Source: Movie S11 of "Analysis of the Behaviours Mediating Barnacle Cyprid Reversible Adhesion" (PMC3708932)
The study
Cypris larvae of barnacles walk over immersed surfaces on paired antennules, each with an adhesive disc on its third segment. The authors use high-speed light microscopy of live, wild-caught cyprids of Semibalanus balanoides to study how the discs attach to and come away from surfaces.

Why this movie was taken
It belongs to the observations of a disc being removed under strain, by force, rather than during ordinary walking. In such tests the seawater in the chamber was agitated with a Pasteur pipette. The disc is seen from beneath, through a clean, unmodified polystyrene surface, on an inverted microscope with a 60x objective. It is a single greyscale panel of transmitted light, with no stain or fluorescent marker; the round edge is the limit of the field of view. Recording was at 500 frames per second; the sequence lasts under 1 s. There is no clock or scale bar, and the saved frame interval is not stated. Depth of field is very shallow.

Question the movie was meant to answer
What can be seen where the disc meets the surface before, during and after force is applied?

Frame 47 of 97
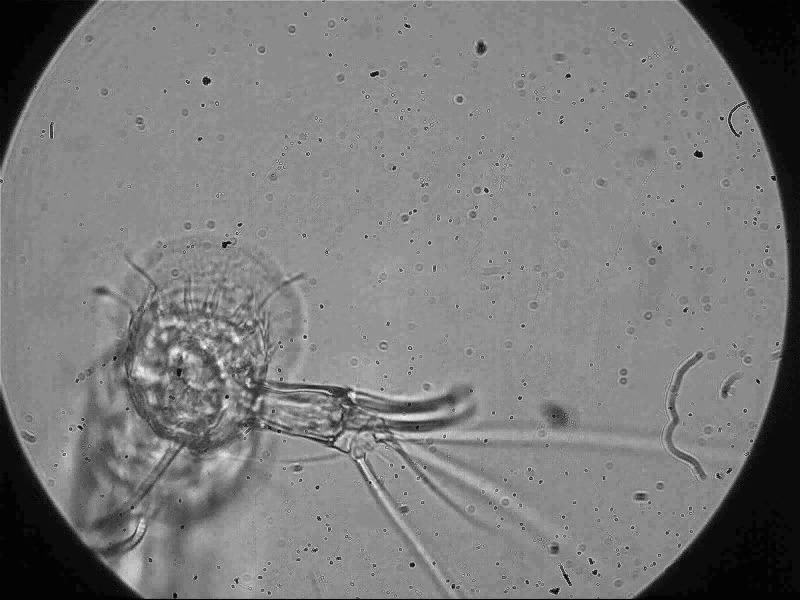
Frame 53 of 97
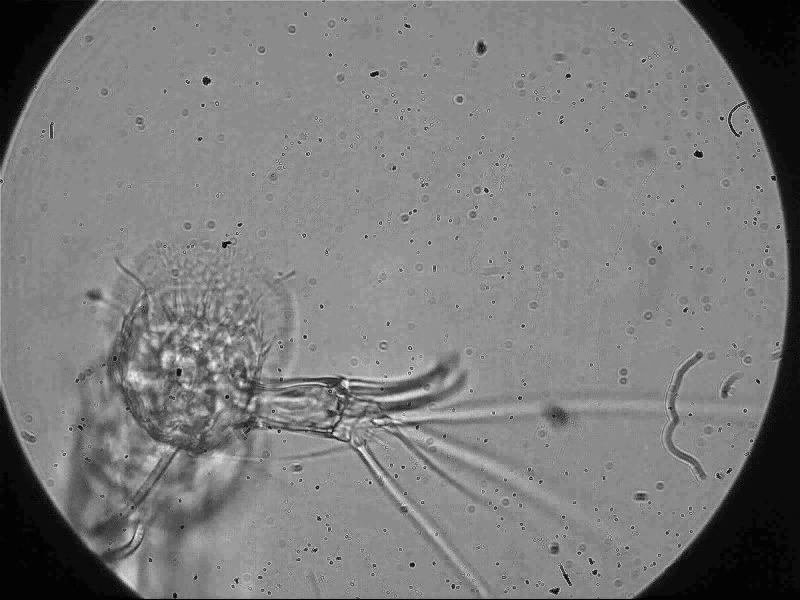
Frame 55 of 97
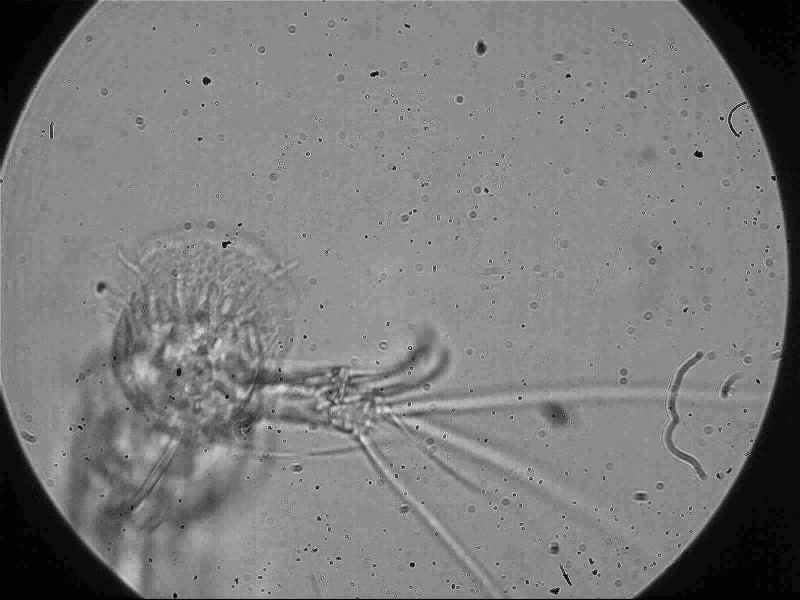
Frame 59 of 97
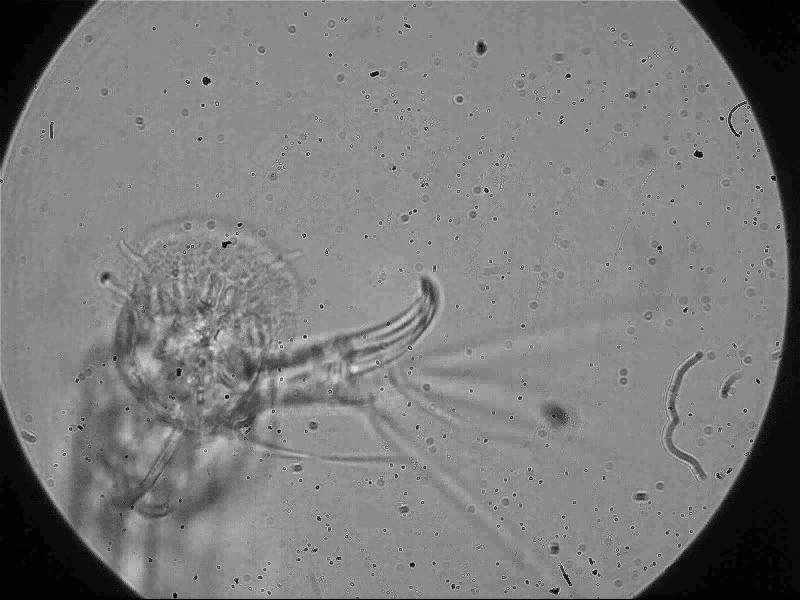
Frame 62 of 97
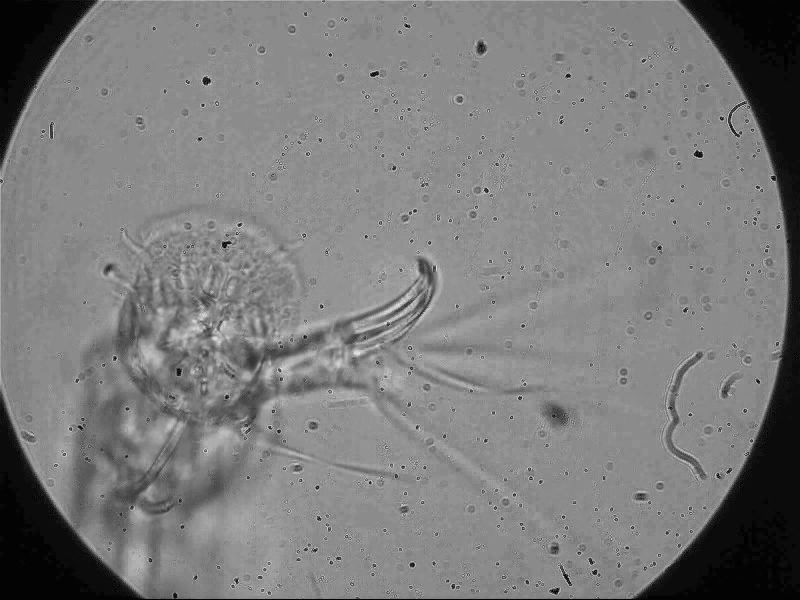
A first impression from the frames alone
Abrupt reversal and tipping after slow creep, resembling elastic recoil at release. Seen: after slow bodyward and sideways creep, disc and limb jump the opposite way between frames 53 and 55. The body-side rim moves farther than the limb, and rim and fourth segment lose focus while the far stipple stays clear. Inference: the compliant bell stored strain and recoiled as the last contact failed, perhaps levering on its far edge. Flow reversal or a muscle stroke could give the same motion, and tilt exaggerates the rim's jump.

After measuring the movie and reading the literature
Barnacle larva's disc jumps back, then drifts
In one movie of a barnacle larva's sticky foot under strain, the foot slid slowly towards the body, jumped about 2 micrometres back within three saved frames, paused for one frame and kept drifting that way; the jump is real, but its cause (springing back, a push from the animal, or the water) is untested.

The cause cannot be tested here: there is no force record, no view of contact, no tracer beside the disc and probably not every original frame. What follows rests on one event in one movie.

A cyprid's adhesive disc, seen through the plastic it stands on, is dragged slowly bodyward and to the left for about fifty saved frames. Between frames 53 and 56 disc and limb step the other way. Dirt on the glass does not move or change sharpness. The disc centre moves 11 px, about 2.2 um, the lower rim 9 and the limb 8; optical flow agrees on direction and on disc exceeding limb. Rim and limb blur while the far field becomes clearer, consistent with tilt, which was not measured.

Disc and limb then nearly stop for one frame while the fourth segment keeps swinging, and move on for forty frames, ending beyond their start. The brief step and the long transport are separate; recoil cannot explain the second.

An elastic step fits the step-and-stop form and the greater bodyward displacement of proximal parts in the creep. The paper reports about 30% lateral displacement before peeling and infers stored energy from a jerk at voluntary removal. Several measurements speak against it. The return is about 20 degrees off the creep path. The right velum edge had slid about 40 px. Within-disc differences in the step are small by optical flow. The creep stalls and the fourth segment speeds up one frame before the jump.

Failure of the last contact, the first reader's trigger, predicts a snap toward the puller, as in S4. S2, S9 and S10 also leave without turning back, and S5 lunges outward with the limb leading. None of these five movies repeats the step, and none is a labelled pipette test.

The suggested refuter was tracers reversing before or with the limb. The one trackable particle, about 105 um away, did not reverse in y or step with the disc. Yet it was already moving in the disc's later direction, its leftward drift quickened from about frame 50, and it sped up from about frame 62. Flow therefore remains possible.

The paper uses S11 and Figure 4 only for putative microbubbles. Figure 4B matches frame 53; 4A, labelled as normal attachment, matches a moment inside the jump by landmarks. The original recording is needed to confirm that.

The event is real and undescribed in the passages read. Partial elastic return is the favoured reading at about 40%, with muscle and flow close behind.

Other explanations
1) Muscle stroke or body shift (about 25%). For: the fourth segment swings in bouts (about frames 8, 20, 31, 55-60) and begins to speed up at 52->53, before the jump; S5 shows a limb-led outward lunge. Against: in S5 the limb moves about twice as far as the disc (-126 against -66 px), here slightly less.
2) Water flow or a new pipette pulse (about 23%). One particle, at (589,85), about 105 um from the disc centre and at unknown height, moved upward throughout: -0.9, -0.7, -0.2, -0.5 px/frame at frames 53-56, while the disc changed from about 0 to -5. It did not reverse in y. Its x drift reversed only at about frames 57-59 and its upward speed rose to about 3 px/frame from about frame 62. Against a general flow reversal causing the step: no step in the particle. For a role of flow: the particle was already moving in the direction the disc later took, its leftward drift quickened from about frame 50, before the jump, and its later speed resembles the disc's; flow on the body is untested.
3) Recoil at failure of the last contact, as first written (about 10%). A limb pulled bodyward should snap bodyward when freed, as in S4 (1 movie); here disc and limb go the other way. Contact was not measured, so this is argument from direction only.
4) Camera, stage, focus or splice artefact (about 2%). Dirt stationary, fourth segment continuous. Saved frames are probably decimated, which limits timing; tilt can exaggerate rim motion.

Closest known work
Nearest, opened: PMC3708932, the source. Same animal and movie; stored-energy jerk at voluntary removal and shear compliance. Left as new: only the description, in one event, of a step away from the body followed by a pause and drift during imposed force. Opened in passages: PMC8942358, synthetic microcups whose detachment is preceded by elastic lip buckling; elastic cup mechanics similar, no return step in the passages read. Abstract openings only: PMC5361150, PMC9254672, PMC7286893, PMC3859514; no return jump mentioned there. Three searches, so absence from print is not established.

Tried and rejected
Stage or focus jump (rejected); repeated or simple dropped frame (rejected). First template tracking was pinned by static dirt (the 'lower hook' was false); repeated with dirt masked. A long tracking script returned nothing and was rerun in shorter form. Particle track unreliable after about frame 75. Stipple tracking across 54-55 is poor (template and flow disagree), so recoil gradient within the disc was dropped as evidence. Velum-edge motion was read from kymographs and filtered frames only. Corrected from my first draft: particle distance (about 105, not 85 um) and its speed at frame 53 (-0.9).

